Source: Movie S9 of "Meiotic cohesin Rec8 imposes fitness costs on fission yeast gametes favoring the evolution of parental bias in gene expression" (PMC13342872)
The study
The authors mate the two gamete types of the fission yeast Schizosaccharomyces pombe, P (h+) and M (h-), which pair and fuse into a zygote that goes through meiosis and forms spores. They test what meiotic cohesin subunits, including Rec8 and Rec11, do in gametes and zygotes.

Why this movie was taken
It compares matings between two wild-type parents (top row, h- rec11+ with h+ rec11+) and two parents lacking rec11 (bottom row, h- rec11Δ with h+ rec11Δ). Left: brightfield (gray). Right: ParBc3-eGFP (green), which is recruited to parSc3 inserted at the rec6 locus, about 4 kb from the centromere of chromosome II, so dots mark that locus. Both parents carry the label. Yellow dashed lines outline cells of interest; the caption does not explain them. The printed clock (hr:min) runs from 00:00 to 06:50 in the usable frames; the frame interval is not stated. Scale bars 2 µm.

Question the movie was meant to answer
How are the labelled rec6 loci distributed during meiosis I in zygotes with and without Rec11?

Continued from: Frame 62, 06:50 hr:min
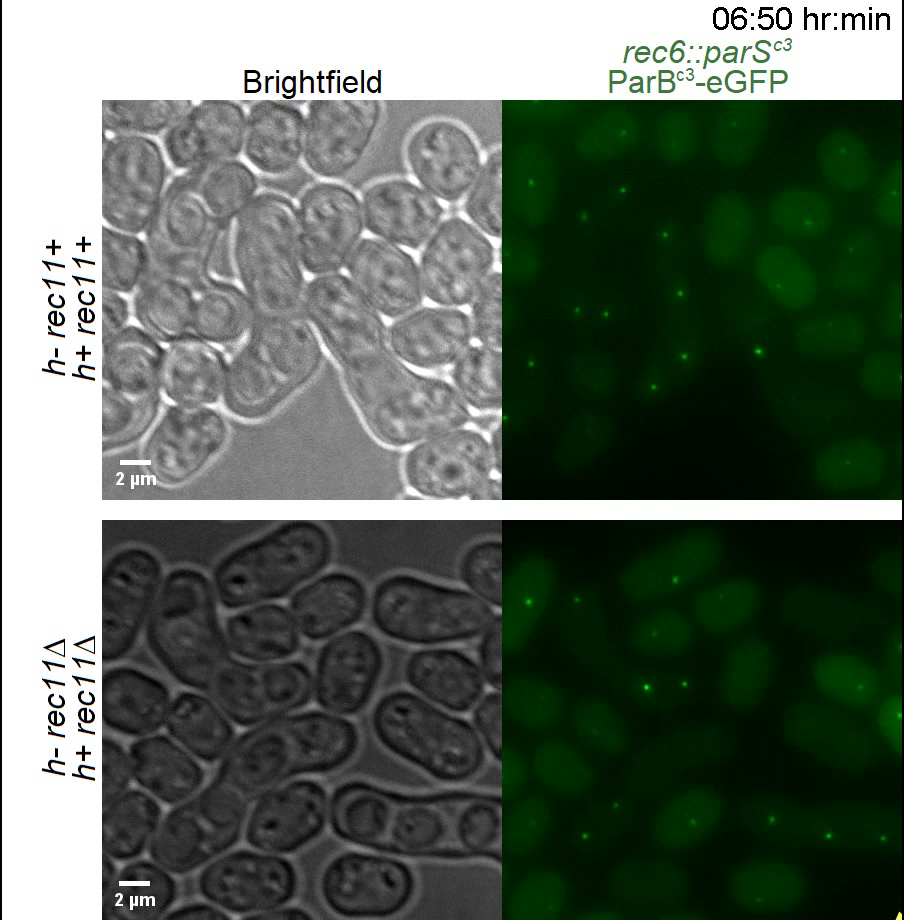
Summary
Starved fission yeast gametes fuse, their nuclei join, and the replicated homologs pair and recombine before meiosis I separates homologs and meiosis II separates sisters. Contacting gametes remodelled their shared walls by 01:00 and had become zygotes by 02:00 in both crosses, so mating does not need Rec11. From 02:30 to 03:00, probably meiotic prophase, each wild-type zygote mostly kept its ParB-eGFP-marked rec6 loci as one compact, moving dot, whereas the rec11Δ zygotes often showed several separate dots. The left wild-type zygote segregated its loci by 03:20 and the right one between 03:30 and 03:50; meiosis II followed by 03:50 and 04:10, giving four dots each. One had formed four single-dot spores by 05:10, after which the wild-type row is held still. Among the rec11Δ zygotes, the lower one moved its whole cluster to one half by 03:20 and split it by 03:40, the upper one divided by 04:40, and the lower-right one by 04:50 at the latest. They made spore-like compartments by 06:50, with label missing from half of the lower zygote and uneven in the upper one.

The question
The movie answers this partly. Wild-type zygotes distribute the loci evenly: both send groups about 10 µm apart (03:20 and 03:50), and each group then opens into a pair, which fits homolog separation with sisters together. Without Rec11, distribution can be unequal. The upper zygote puts one locus against a group of three (04:40, resolved at 05:00), then splits the three two to one by 05:10. The lower zygote is best explained by 4:0 nondisjunction: its whole cluster moved about 4 µm into one half, split once, never divided again, and left the other half's spores without label (03:20 to 06:50). Horsetail movement or out-of-focus loci are not excluded. The lower-right zygote may be even, but is cropped. Only two wild-type and three mutant zygotes, identically labelled homologs and no nuclear marker limit the conclusion.

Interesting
1. Rec11Δ zygotes resolve three loci in prophase (03:00), and four are marked in the upper zygote at 03:40, although Rec11 is thought to act mainly on arms. A companion movie marking one parent's rec6 shows a rec11Δ zygote with mostly one dot that briefly opens into two, so much of the spread may be homologs lying apart, with sisters opening only transiently. Other work also finds sister centromeres connected until meiosis II without Rec11 (PMC4439085). I am moderately confident of the dispersal, less of its cause. Counting single-parent dots in many zygotes, with faster three-dimensional imaging, would separate sister from homolog splitting.

2. Spores form in the half of the lower rec11Δ zygote without visible label (06:50). Spore packaging may therefore not check for a complete chromosome set; recombination-deficient rec12Δ crosses likewise make tetrads despite poor spore viability (PMC3846778). I am fairly sure of the compartments, less sure that chromosome II is absent. Nuclear and forespore-membrane markers, z-stacks and spore viability would test this.

3. Diffuse ParB-eGFP stays flat or falls in mating cells while many non-mating neighbours brighten. The wild-type partners are already dimmer than several neighbours at 00:10, before fusion, so dilution by zygote growth cannot be the whole cause. Sexual differentiation may reduce its synthesis or increase turnover. My confidence is low. Quantifying total fluorescence per cell alongside a constitutive reporter, with autophagy mutants, would help.

